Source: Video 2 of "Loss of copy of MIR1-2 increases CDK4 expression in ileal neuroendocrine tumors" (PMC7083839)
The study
Ileal neuroendocrine tumours often lose one copy of chromosome 18, which carries MIR1-2, the gene for microRNA MIR1-3p. The authors put MIR1-3p into cultured neuroendocrine tumour cells to test its effects on cell-cycle genes and on growth, and study patient tumours.

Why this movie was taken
It is one of four growth movies. It shows BON1, a human pancreatic neuroendocrine tumour cell line, transfected with MIR1-3p about 16 h before imaging; Video 1 is the same line with control microRNA. Single panel, greyscale, with no fluorescent marker described, from an Incucyte ZOOM live-cell microscope. One representative field of a plate, one image every 2 h; the printed clock runs from day 0, 0:00 to day 4, 22:00. Field 1.70 x 1.27 mm; scale bar 300 µm.

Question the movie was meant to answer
How does the area covered by BON1 cells change over about five days after MIR1-3p transfection, compared with control microRNA?

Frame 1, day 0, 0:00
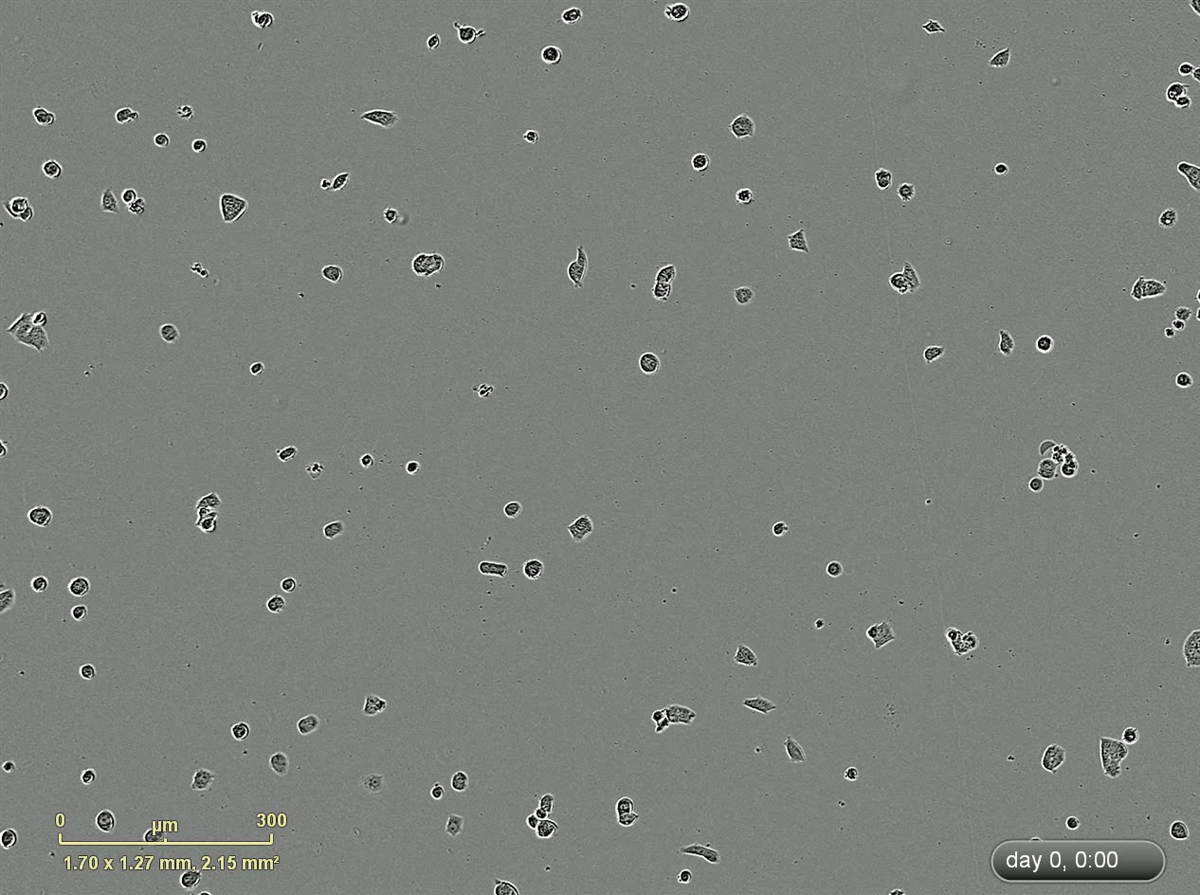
BON1 cells are pancreatic neuroendocrine tumour cells that grow attached to plastic. A cell flattens, grows through the cycle, rounds up to divide, and leaves two daughters that usually stay close, so single cells normally become islands whose area records division, spreading and death together. The transfected MIR1-3p should load into Argonaute complexes and lower the output of matching messenger RNAs, which the authors expect to include cell-cycle genes. Such a block works slowly, because existing proteins must first decay, and transfected microRNA is diluted at each division. The test is therefore whether islands expand over days.

About 16 h after transfection, the population is sparse, with roughly a hundred single cells and small clusters covering only a few per cent of the surface, so crowding cannot yet limit growth. Some cells have gripped the substrate and are flat, angular or spindle-shaped; many others are still compact and bright-rimmed in this unlabelled image. Those are probably incompletely spread after plating or transfection, though some could be mitotic or dying. A few shrunken, beaded clumps, including one in the close-up, look like dying cells, plausibly from transfection stress. One frame cannot separate these fates or show a MIR1-3p effect.

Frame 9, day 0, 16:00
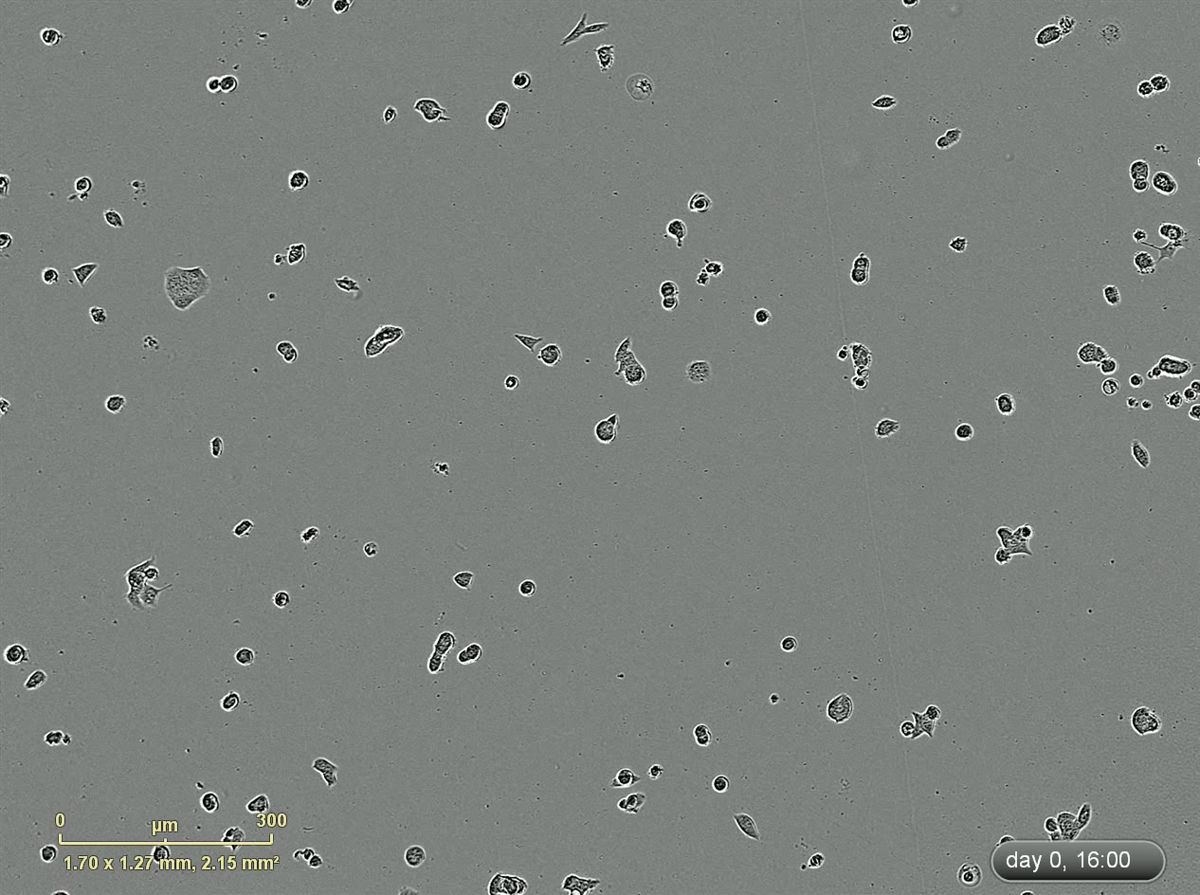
The BON1 population is remodelling more than expanding. After 16 h its footprint has grown by only about 15%, from 4.7 to 5.4% of the surface, whereas the control-microRNA field (Video 1) gains about 40%. The gap fits a MIR1-3p effect, but it rests on one field each, and this field slides by about 0.1 mm before 8:00, so edge cells are poor evidence of gain or loss.

Adhesion is changing in both directions. One cell in the left part of the field rounds up by 4:00, has a flat companion at 6:00 and becomes a broad flat patch by 14:00; this could be a division whose daughters spread together, though the two are not resolved. A spindle cell in the close-up rounds up by 10:00 and is still single and round at 16:00. Normal mitotic rounding usually lasts about an hour, so this cell has probably lost adhesion, stalled in mitosis or begun to die; the images cannot decide.

Two neighbouring cells meet by 6:00 and stay a compact doublet, so clusters also form by contact, not only by division. The beaded clump sheds its debris by 6:00, leaving flat cells, but a nearby cluster looks retracted and beaded by 14:00, suggesting continuing death. A thin, nearly empty ring also appears alone at 6:00, the likely remains of a swollen cell. Slowed proliferation or loss offsetting division could explain the weak growth.

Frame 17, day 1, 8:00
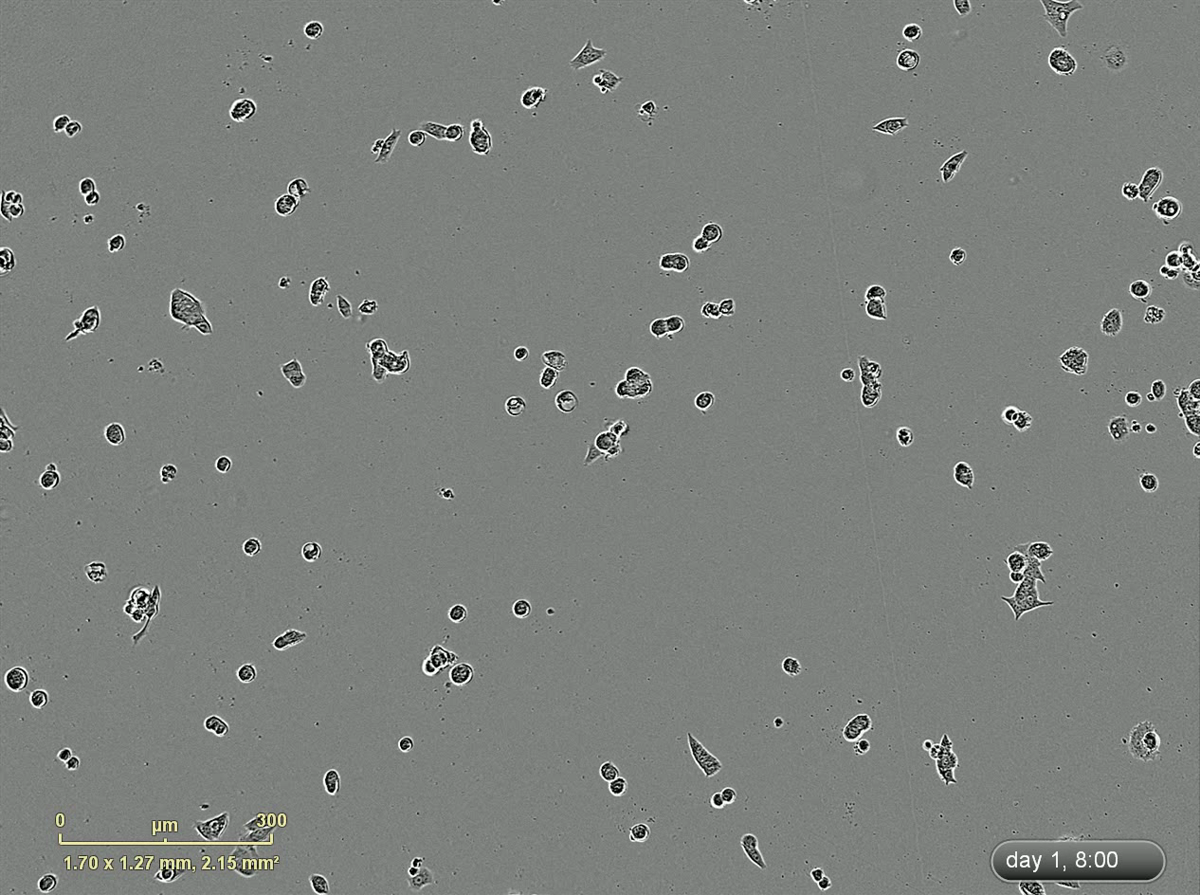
BON1 cells are still exchanging adhesion states, but they are also gaining ground. By 8:00 on day 1 their footprint has risen by about a quarter, to 6.7% of the surface; the control field gains about half over the same 16 h, so this population grows but lags.

One compact cell in the right part of the field becomes two smaller touching cells between 22:00 and 0:00, and the pair persists to 8:00. This is probably a division, suggesting that MIR1-3p has not completely arrested the population. A pairing lower down at 2:00 resolves to one cell by 8:00, more like a loose neighbour passing, so doublets alone cannot be counted as births.

A cluster below them pushes out lobes by 22:00 and flattens into a broad, pointed sheet by 6:00, expanding its footprint largely through actin-driven spreading. Conversely, the broad flat patch on the left contracts and thickens by 8:00, and a small pointed part now stands out at its edge. A beaded cell, present from 22:00 onward, is probably dying. Left of centre, several round cells develop clear spaces or ring-like outlines between 4:00 and 8:00, which fits failing volume control. Spreading, retraction and swelling therefore alter area independently of cell number.

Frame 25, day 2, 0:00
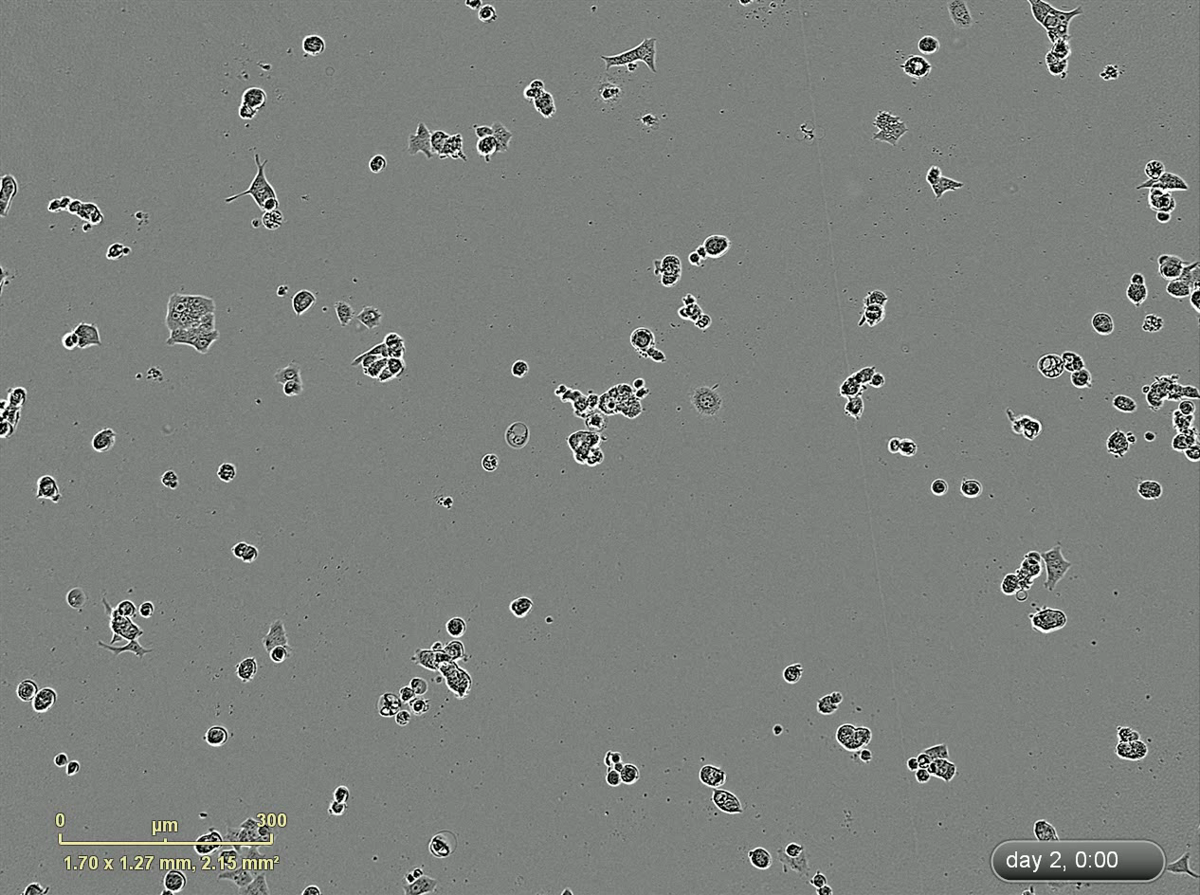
BON1 births are now adding to the islands, and the footprint rises by about 30% to 8.7%, roughly half the relative gain of the control. In the right part of the field, a spindle-shaped cell shortens by 16:00, overlaps a second body at 18:00, and two cells stand apart from 20:00 to 0:00. In the upper right, another spindle-shaped cell rounds up between 14:00 and 20:00 and is a pair, one round and one flat, from 22:00. Two small bodies at the edge of the left-hand patch at 16:00 flatten by 18:00, as daughters would. These are probable divisions, so some MIR1-3p-transfected cells still complete the cycle; cells that received little microRNA could account for them. A doublet on the right is less secure, because it looks single at 14:00.

One event looks abnormal. A compact body on the right spreads and turns granular, and by 20:00 three separate bodies replace it, the largest full of clear vacuoles. An unequal or multipolar division, or two stacked cells of which one divided, could explain this.

Other islands grow by gathering neighbours: near the centre, separate cells and clusters join into an irregular aggregate. The pointed sheet on the right breaks apart by 16:00, while the left-hand patch spreads again. A beaded cell on the right stays almost unchanged, probably an attached corpse that still occupies area.

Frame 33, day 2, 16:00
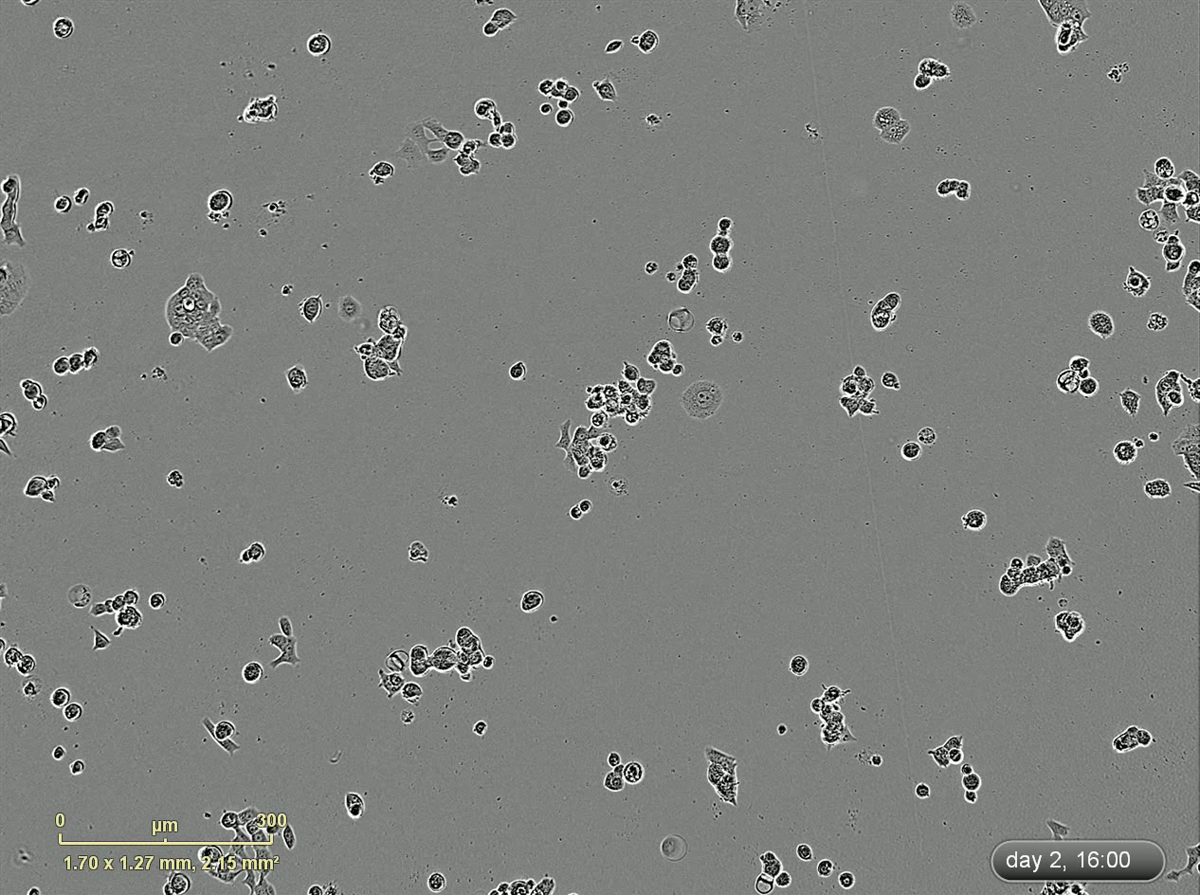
BON1 cells are now dying visibly while islands grow by gathering, spreading and some division, so the footprint rises by about a fifth, to 10.4%; the control gains about 45%. In the close-up, one member of a touching pair holds clear spaces by 2:00, balloons by 14:00 and is a small beaded body by 16:00. That suggests failed volume control followed by collapse, although transient blebbing is possible. A similarly swollen cell in the cluster above stays inflated, so this state does not always collapse quickly. Thin, free, nearly empty rings also appear elsewhere from 10:00.

Two cells low in the field, touching from 2:00, flatten into an angular patch by 12:00, enlarging their footprint without needing a birth. A spindle cell in the upper right rounds between 12:00 and 14:00, and its pair becomes a row of three lobes, possibly a division. In the left-hand patch, two small bright bodies at 8:00 flatten by 10:00, another probable division.

The two newborn cells stay apart until 4:00, but a single body occupies their site at 6:00. One has probably detached, or the two have come together; their long separation still supports a birth, though its gain may not last. Slow growth thus reflects death as well as division.

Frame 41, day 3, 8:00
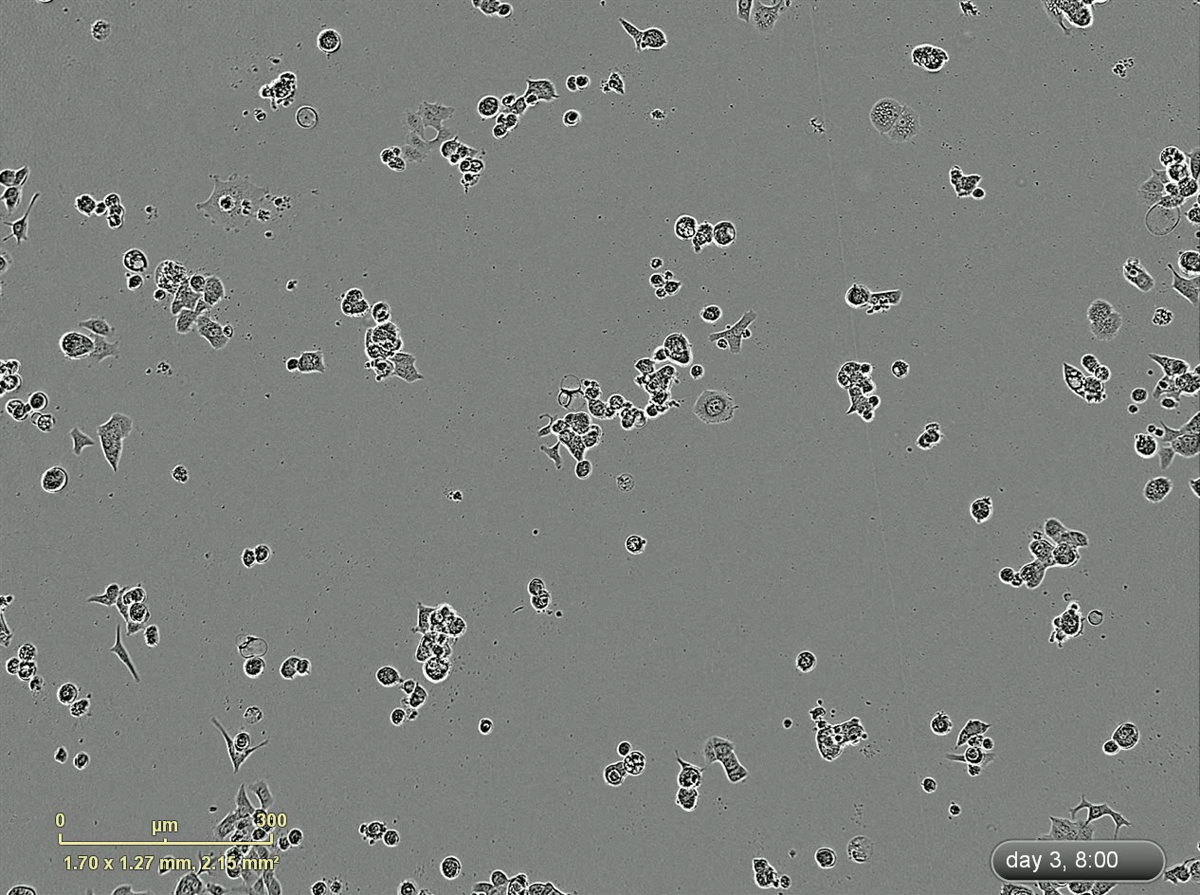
BON1 cells are still dividing and dying side by side, so the footprint rises by about a fifth, to 12.6%, while the control gains nearly half. In the close-up, a compact cell, single through 22:00, elongates by day 3, 0:00 and becomes a pair that persists to 8:00, one member flattening. In the right part of the field, a granular, disc-like cell also becomes two by 0:00, and both are still there at 8:00. These are probable divisions, so the cycle is not fully blocked three days into imaging.

The broad patch above the first pair parts from its neighbour, then contracts sharply between 0:00 and 2:00. One granular mass is left among several flat cells, so the patch was a tightly joined island rather than one cell. The mass ends beaded and looks like death. Above it, a round cell blebs over its whole surface at 0:00 to 2:00 but spreads into a thin, pointed patch by 8:00, so blebbing alone did not mean death. Ballooned cells persist or appear elsewhere, some now almost empty rings, suggesting membrane failure.

Meanwhile a compact clump spreads by 2:00 and separates into two angular cells by 6:00, while a small triangular cell stretches into a spindle, probably by actin-driven protrusion. These gains in footprint need no births.

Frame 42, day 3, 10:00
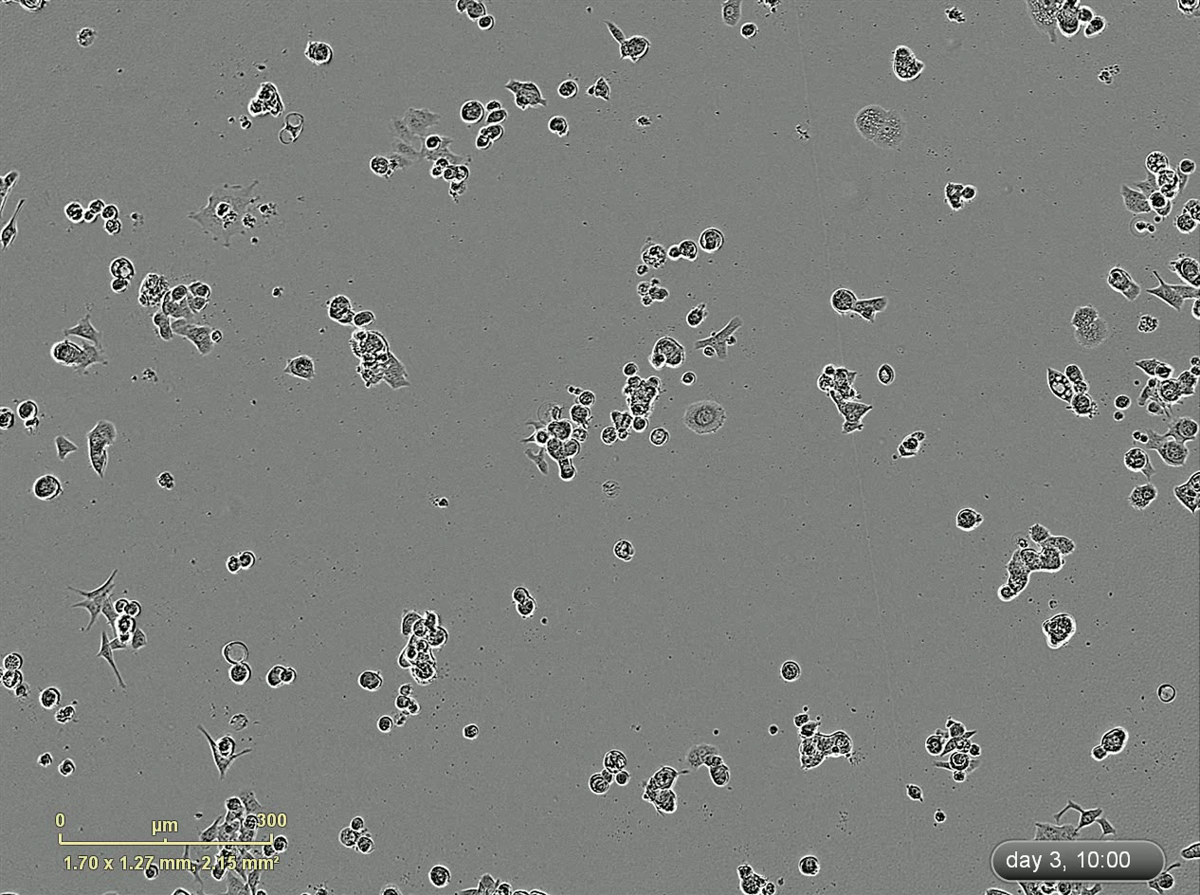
BON1 cells are losing swollen cells while living neighbours reshape, so this two-hour step adds little net area. The large, nearly empty balloon beside the upper-right cluster is gone by 10:00, leaving a smaller faint ring around compact bodies. A thin ring at the central aggregate also disappears, as does a granular, ghost-like cell low in the field. These losses fit rupture or detachment after membrane failure, supporting a terminal fate for the emptiest rings. Others persist, and the ring missing beside the lower-right clump may simply have drifted to where a free one now lies.

Survivors remain active: a cell in the lower-left cluster extends several pointed processes, and the lower part of a clump in the close-up flattens into a triangular patch, probably by actin-driven spreading. A nearby spindle-shaped cell stays attached despite large vacuoles, so vacuolation does not mean immediate death. No division is clear here, but two hours is too short to infer arrest by MIR1-3p.

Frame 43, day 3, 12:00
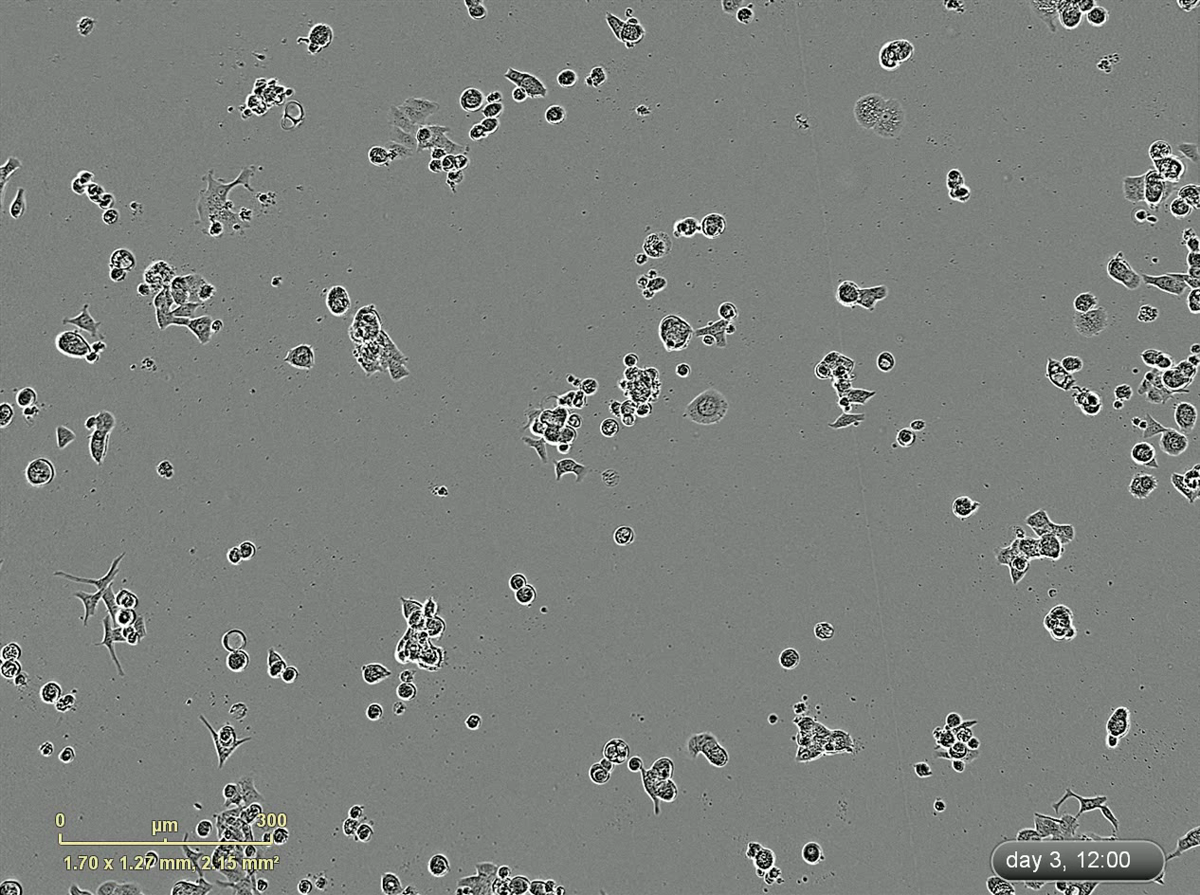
BON1 clusters are loosening and spreading, so footprint is redistributed without a clear birth. In the close-up, a smooth-lobed clump flattens by 12:00 into angular cells with straight shared borders, which fits actin-driven spreading while cell–cell contacts hold. The triangular patch I described as one spreading part of a clump now resolves into a spindle-shaped piece and a separate flat sliver, so it probably held at least two cells. A flat, pointed cell likewise parts from the base of the central aggregate. In the right part of the field, one of the two granular disc-like cells rounds up beside its flat partner, which confirms that they are separate cells and supports their earlier birth.

Contact also works the other way: a round cell reaches a neighbouring spindle-shaped cell near the centre. A granular round cell appears alone low in the field, with no parent visible beside it, so it probably drifted in.

The free, empty ring at lower right has gone, probably washed away or disintegrated, while other rings and the vacuolated cell persist.

